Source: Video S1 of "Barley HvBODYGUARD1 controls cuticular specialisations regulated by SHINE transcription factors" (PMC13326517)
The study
The authors use barley and durum wheat mutants, microscopy, lipid chemistry and gene expression to ask what HvBDG1, which encodes an α/β hydrolase related to Arabidopsis BODYGUARD, and two SHINE transcription factors do in leaf and grain cuticles.

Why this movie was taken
It is part of the test of where the HvBDG1 protein sits in living cells. HvBDG1 fused to red fluorescent protein (RFP-HvBDG1, shown in magenta) is driven by the 35S promoter and transiently expressed in Nicotiana benthamiana leaves by Agrobacterium infiltration, with the p19 silencing suppressor. Abaxial leaf epidermal cells were imaged by confocal microscopy 3 days after infiltration. One panel, one colour, with black margins; no other marker is shown. The legend gives a 10 µm scale bar, but none is evident in the two frames checked. Frame interval and duration are not stated; the file has many repeated frames (about 39 distinct).

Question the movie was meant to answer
Where in the cell is the RFP-HvBDG1 signal, and does its distribution change over time?

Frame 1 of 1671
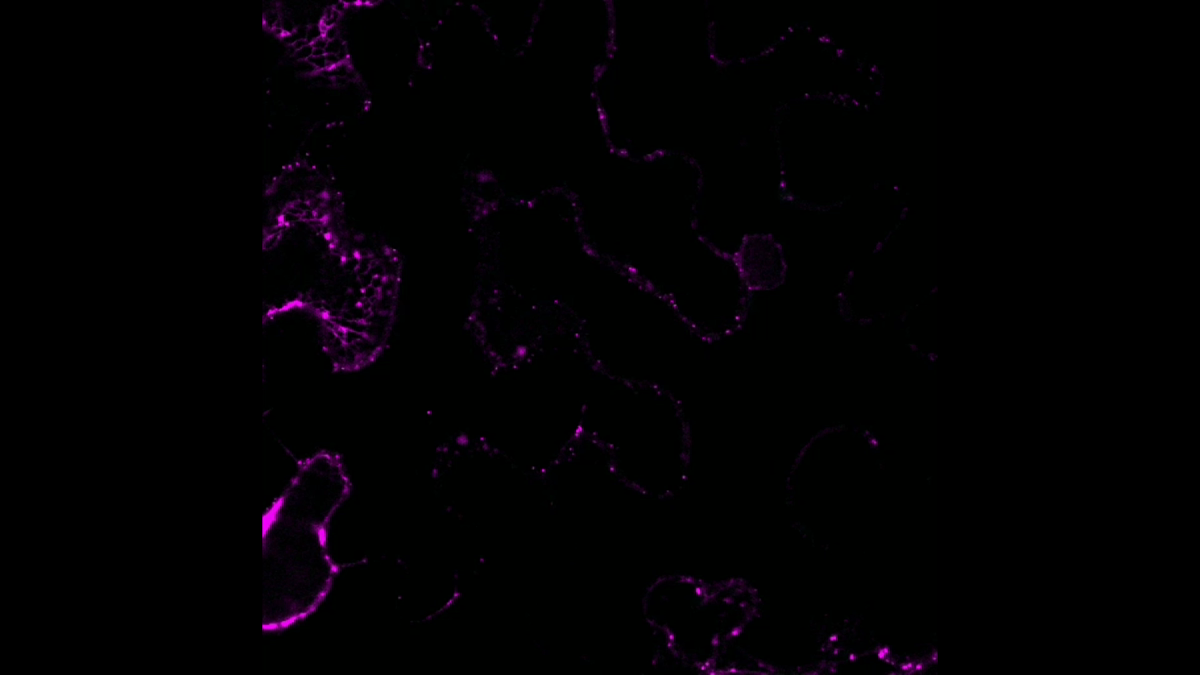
These are leaf pavement cells, interlocking like jigsaw pieces, each with a large central vacuole that presses a thin layer of cytoplasm against the wall. In living epidermis, actin and myosin normally stream organelles through this layer and remodel the endoplasmic reticulum (ER), while secretory cargo leaves the ER for the Golgi and beyond. BODYGUARD-type hydrolases are needed for a normal cuticle, which forms outside the epidermal cell, so whether HvBDG1 stays inside or is secreted bears on where it could act.

At this moment RFP-HvBDG1 lies mainly in the peripheral cytoplasm. Where the optical section grazes the cortex of the cells at the left, it fills a polygonal mesh with converging strands, a pattern typical of cortical ER. Bright puncta sit on and beside that mesh and bead the lobed outlines of other cells; they could be Golgi, post-Golgi compartments or overexpression aggregates, and without a second marker I can't choose. Vacuole interiors are largely dark. One faint rounded body with a brighter rim is probably a nucleus inside its ER-continuous envelope. Brightness differs greatly between cells, as expected from uneven transient transformation. The beaded outlines don't prove plasma membrane or wall location, because cytoplasm there is so thin. A single frame can't show movement; later ones will test whether puncta travel and the mesh remodels.

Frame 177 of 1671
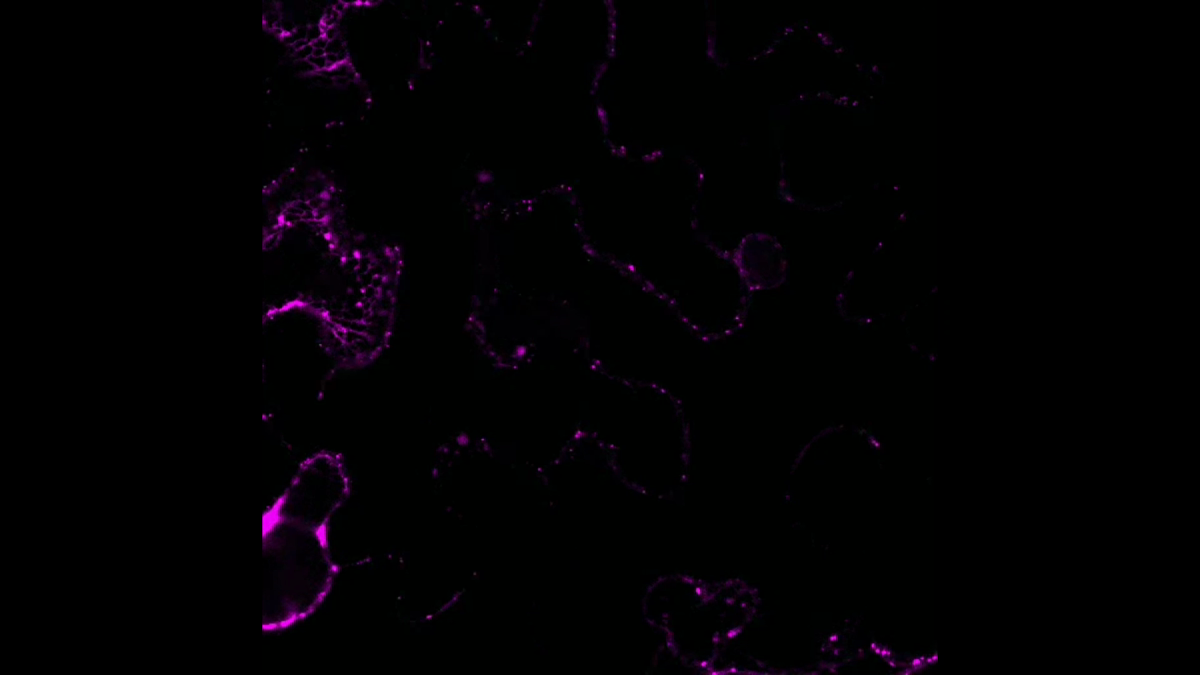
The cytoplasm is on the move and carries RFP-HvBDG1 with it, while the overall distribution holds. Puncta have shifted along the thin strands beside the brightest cell, and the mesh-bearing cell above it draws its lower edge to a point, which then becomes a thread tipped by a punctum. Actin-myosin streaming is the likely driver, as for ER and Golgi in other leaf epidermis, though no actin marker is shown here. The larger cortical ER mesh keeps its main pattern, so this is local remodelling around a persistent network.

In the brightest cell, the marginal pools thicken, one becoming a wedge, and a faint band now joins them between dark regions. Cytoplasm probably bridges the vacuole there, but a small focus shift could also expose it, and the pools are too bright to tell ER from cytosol. The presumed nucleus stays outlined, its rim and interior dimming slightly together, so the ER-continuous envelope reading is neither stronger nor weaker. Nothing yet shows secretion.

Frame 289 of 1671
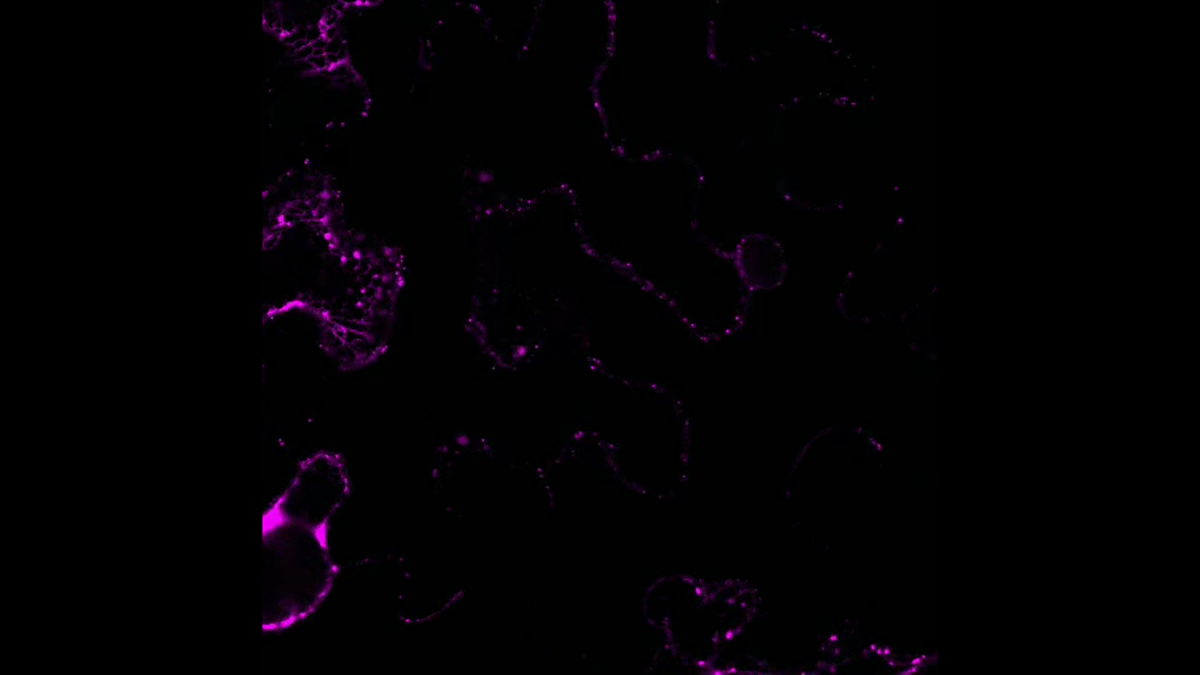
The streaming cytoplasm redistributes RFP-HvBDG1 puncta while the cortical ER stays in place, so the two pools of signal now behave differently. Beneath the mesh-bearing cell, the thread and its terminal punctum are gone and that edge is rounded again; the strand either retracted or slid out of the optical section. Along the same cell's outer margin, several puncta have gathered into a row, and another short file has appeared along a neighbouring lobe. Meanwhile the mesh and its converging strands nearby keep their main layout. Puncta that change place beside a stable mesh fit mobile organelles such as Golgi better than fixed aggregates, although streaming can carry aggregates too.

In the brightest cell, the band between the marginal pools persists and the pools have broadened, which favours a real cytoplasmic bridge, with slow focus drift still possible. The nuclear rim holds. RFP-HvBDG1 remains largely intracellular in pattern, with no visible shift toward the wall.

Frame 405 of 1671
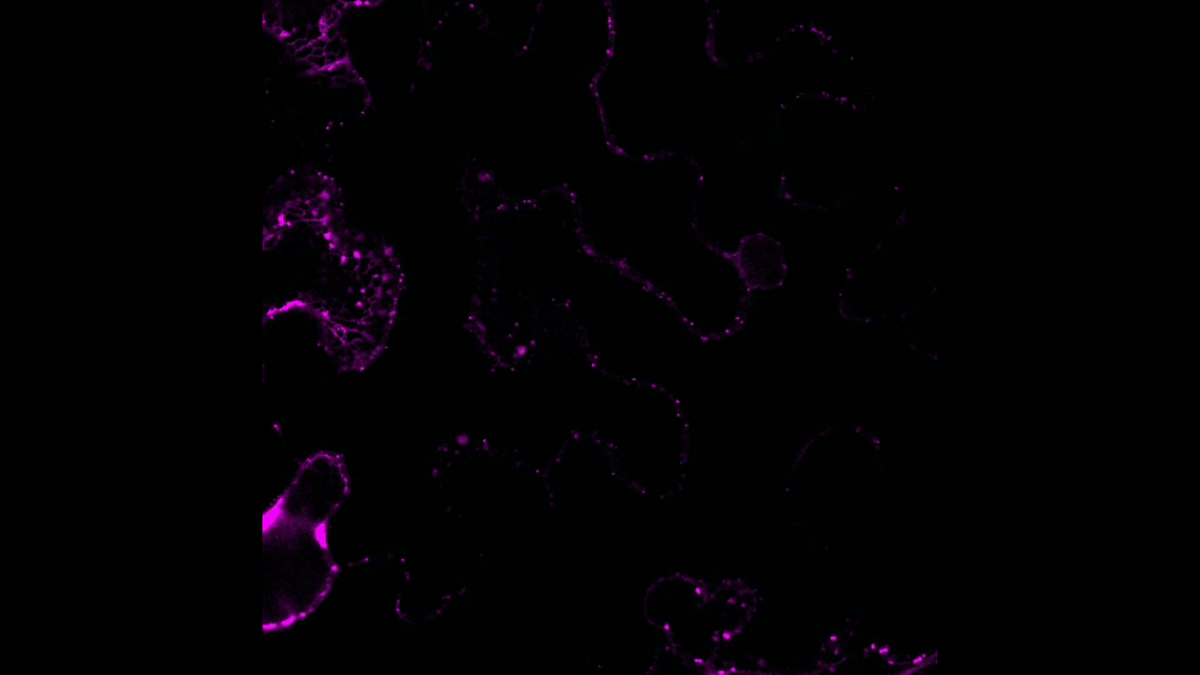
Small bodies carrying RFP-HvBDG1 keep moving through the peripheral cytoplasm while the ER mesh persists. The row of puncta along the mesh-bearing cell's outer margin has loosened into more widely spaced spots, and the pair above the brightest cell has given way to a single punctum slightly farther from it. The polygons and converging strands remain recognisable, so the earlier clustering was a passing arrangement, probably produced by streaming, and not lasting accumulation at the wall.

In the brightest cell, the narrow band has become a broad, diffuse haze reaching over the vacuole, while one marginal pool slims and the other rounds inward. Its soft edge suggests a sheet of cytoplasm lying partly above or below the optical section, so the band need not be a discrete bridge. The neighbouring cell's mesh looks unchanged, so any focus drift across the whole field is small, although a local tilt can't be excluded. The haze doesn't extend through the rest of the vacuole, so it is not good evidence that RFP-HvBDG1 is entering it.

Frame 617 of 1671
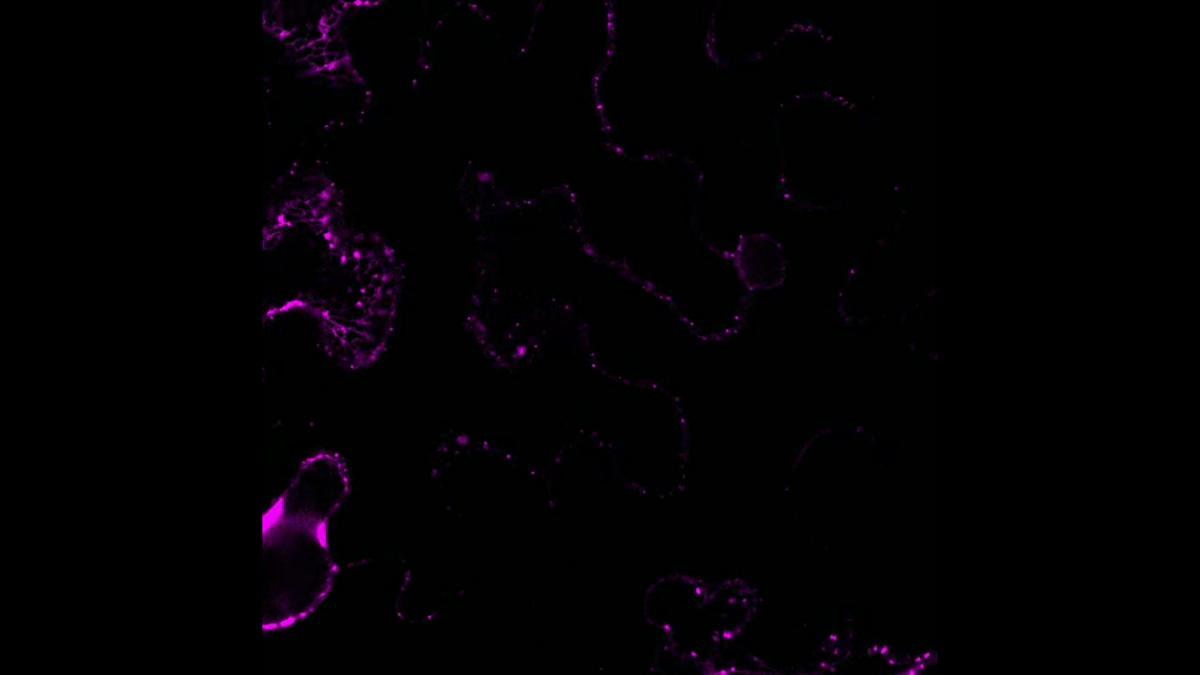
The epidermal cells keep rearranging small RFP-HvBDG1 bodies, but not all of them move. The punctum above the brightest cell has gone and two faint spots lie nearby; with these gaps I can't tell whether it travelled, split or left the section. Puncta along that cell's lobe crest regroup into a row on one shoulder. In contrast, the large spot on the flank of the cell next to the mesh-bearing one, the blurred bodies in neighbouring cells and many bright spots on the mesh itself stay put. Plant Golgi are known to move stop-and-go, but the stationary bodies could equally be aggregates or anchored ER, so the puncta may be a mixed population.

In the brightest cell, the haze gathers into a clearer band flaring into both marginal pools, with the space below darker. That partly restores the cytoplasmic-bridge reading and argues against vacuolar filling. The cortical ER mesh keeps its main pattern, and the nuclear rim persists. One faint, distant cell outline dims by about a third while most others hold their signal, which fits a local shift of cytoplasm or focus better than bleaching. No shift to the wall is evident.

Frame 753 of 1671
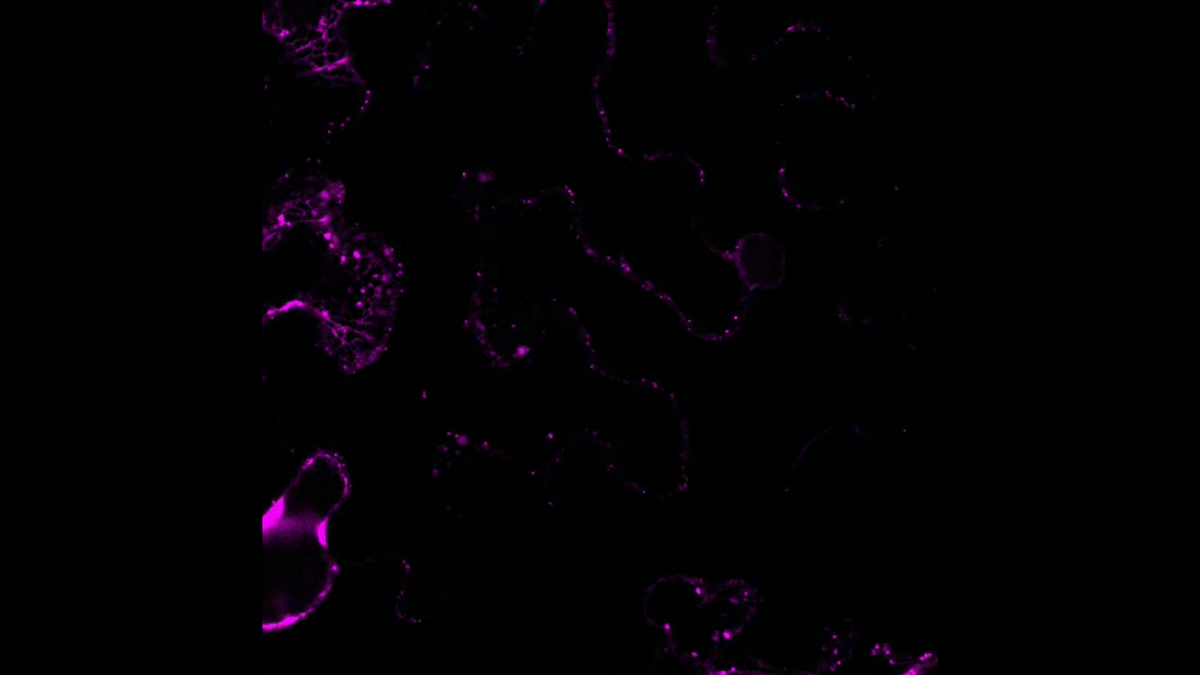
Small RFP-HvBDG1 bodies keep travelling through the cytoplasm while the larger ones hold their places, which strengthens the case for a mixed population. Beside the large spot in the cell next to the mesh-bearing one, a small punctum draws closer and now touches it. Two puncta now sit against the blurred body in the cell below. These contacts could be brief pauses or chance overlap; nothing shows fusion. Another punctum appears in the dark area between cell outlines, faint at first and then bright. It probably entered the section in thin cortical cytoplasm or a strand too dim to see, so its isolation doesn't imply release from a cell.

The cortical ER mesh keeps its converging strands. In the brightest cell, the band between the steady marginal pools brightens and broadens, consistent with cytoplasm over or across the vacuole, though focus may contribute. The vacuole below stays dark, and the nuclear rim is fainter. RFP-HvBDG1 remains intracellular in pattern.

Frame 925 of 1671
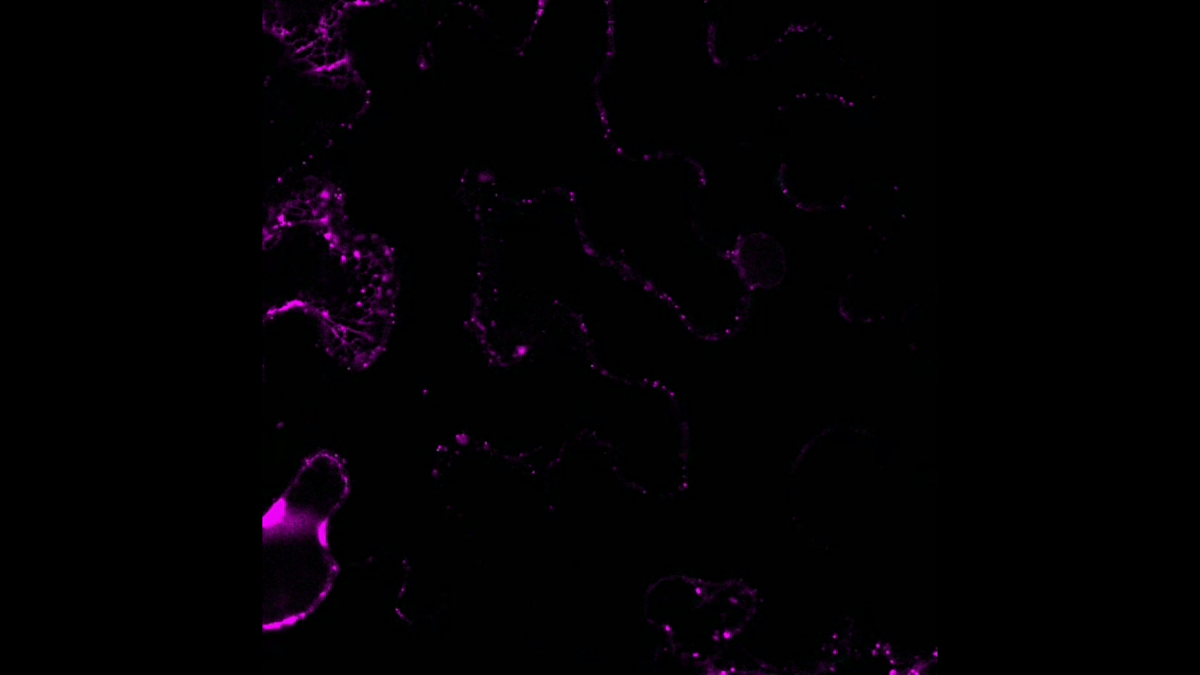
The cytoplasm keeps small RFP-HvBDG1 bodies moving around a lasting ER mesh. The isolated punctum between cell outlines drops out of view and a spot later reappears close by, while others come and go above the brightest cell. Small bodies probably pass in and out of the optical section through dim cortical cytoplasm, so disappearance need not mean fusion or secretion, though I can't be sure the same punctum returned. A bright spot beside the lower cell is lost, while the large bodies stay anchored.

In the brightest cell, the clump on the lobe's shoulder disperses to a small knot along a smoother outline. Two puncta just outside that outline may lie in the neighbour's cytoplasm across the wall. The band brightens by about a fifth and the larger marginal pool grows, while the other pool barely changes. The band is therefore not simply filling at the pools' expense; cytoplasm probably also arrives from above, below or beyond the part of the cell in view. Faint outlines of some distant cells become clearer, which could be cytoplasm or a slight local focus change. The vacuole below stays dark.

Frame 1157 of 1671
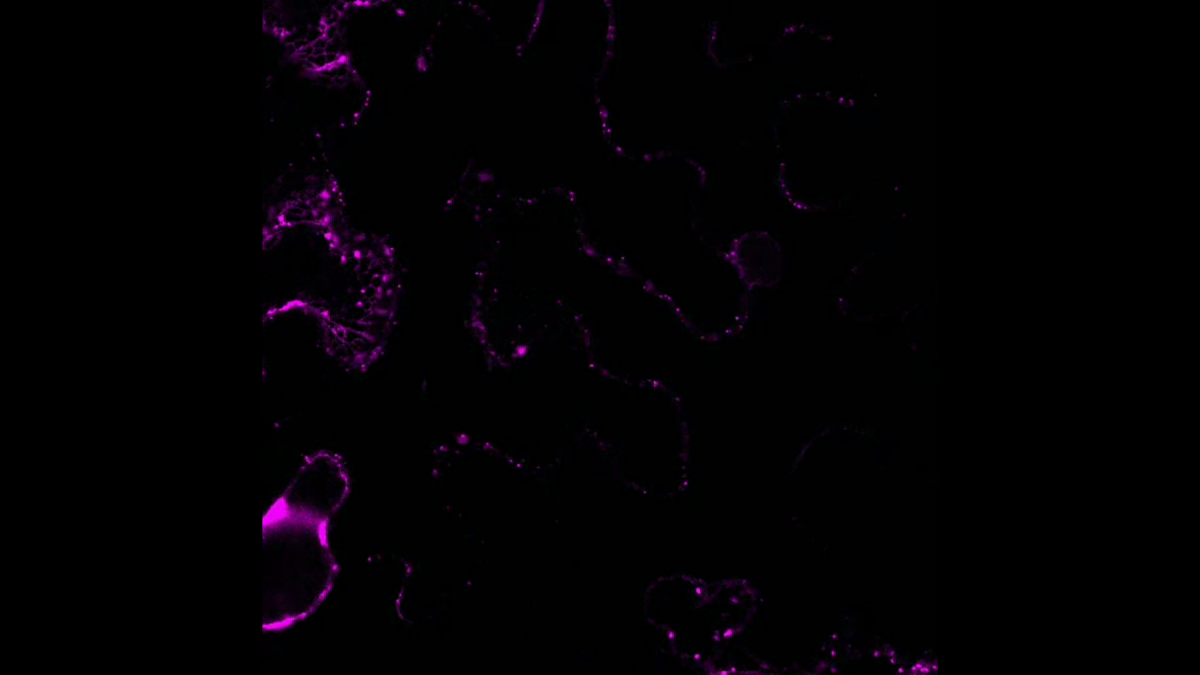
Streaming cytoplasm briefly lines up small RFP-HvBDG1 bodies along a shared path, then disperses them. In the dark area between the mesh-bearing and brightest cells, a single spot gives way to a pair and then, at one time point only, to a file of five puncta, before one spot with a faint tail remains. The tail and the alignment suggest a dim cytoplasmic strand or cell margin, probably with actin tracks. This strengthens the earlier view that isolated puncta there travel in cytoplasm too faint to see. The punctum farther out leaves and re-enters view, then gives way to a short faint thread on the same line, which fits a strand there too. The large bodies remain in place.

Around the brightest cell's lobe, puncta still sit just outside the crest and another appears beside the opposite shoulder. They could lie in a neighbour's cytoplasm; one marker cannot establish secretion. The band shifts toward the lobe and becomes a more even link between the pools, while the larger pool loses a little signal, consistent with cytoplasm shifting over a vacuole that stays dark, or slight refocusing. The cortical ER mesh persists, so the overall distribution is unchanged.

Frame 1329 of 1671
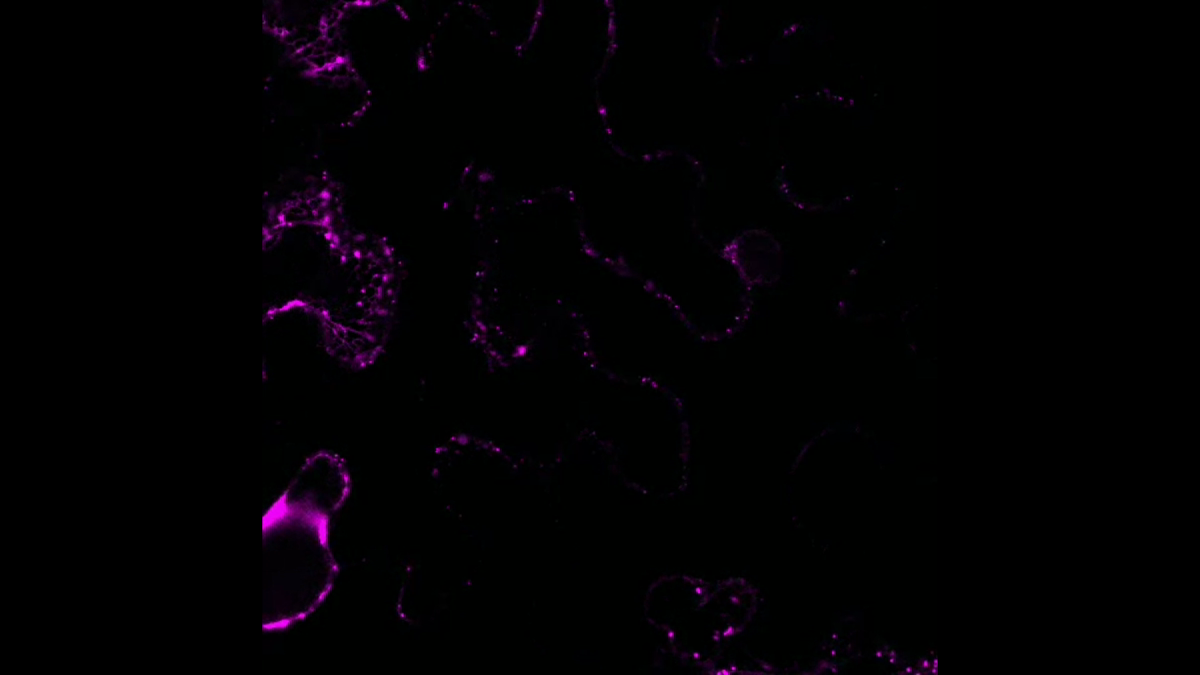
The epidermal cells keep routing small RFP-HvBDG1 bodies along narrow, dim paths. Between the brightest cell and its neighbour, a short row of puncta extends as a faint file toward the brightest cell's angular corner, then fades to almost nothing. That corner probably marks where neighbouring cells meet, so the file likely follows a thin cytoplasmic margin beside a shared wall. The path between the mesh-bearing and brightest cells also refills briefly and empties, which supports repeated traffic along fixed tracks over random appearance. Beside another neighbour's large stationary body, a small punctum lingers while others cluster along the adjoining margin, with no clear fusion.

In the brightest cell, the band spreads a diffuse plume into the lobe and blends with one marginal pool as the other shifts lobeward. Cytoplasm probably moves over the vacuole there, though focus could contribute; the larger vacuole stays dark. The cortical ER mesh remodels only locally, and still nothing shows secretion.

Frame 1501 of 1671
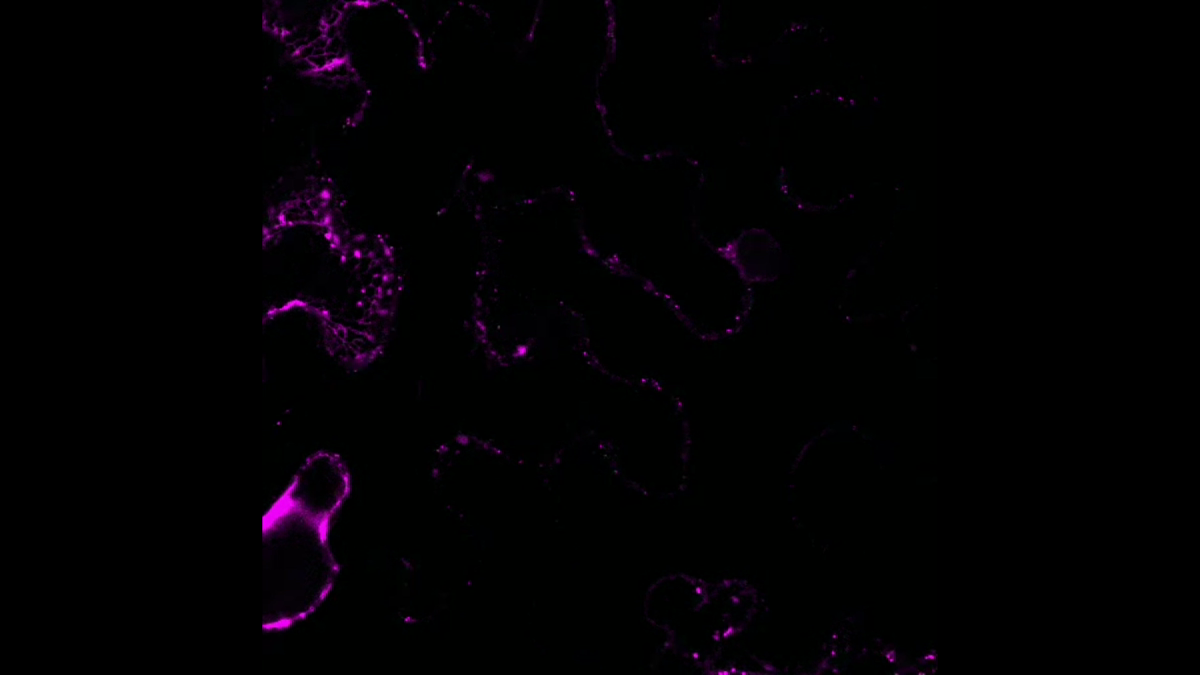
The brightest cell shifts its cytoplasm, and the RFP-HvBDG1 in it, out of the band and along the lobe's edges. The plume that reached into the lobe disappears and the band thins, while one marginal pool enlarges by about a third and grows a tapering tongue up the lobe's flank, and the other, now slimmer, joins a more continuous strand along the opposite edge. Gain at the margins alongside loss from the middle fits streaming around a vacuole better than focus drift alone, and the neighbouring ER mesh and the presumed nucleus show no matching change. The lobe and the main vacuole stay dark.

Elsewhere, small bodies again enter the path below the mesh-bearing cell, one first, then two after a faint interval. A short spur with puncta also rises from a neighbour's margin and drops back, probably a transient cytoplasmic strand. The large bodies hold still and the cortical ER mesh rearranges only some strands, so the stable and mobile pools persist, with no sign of secretion.

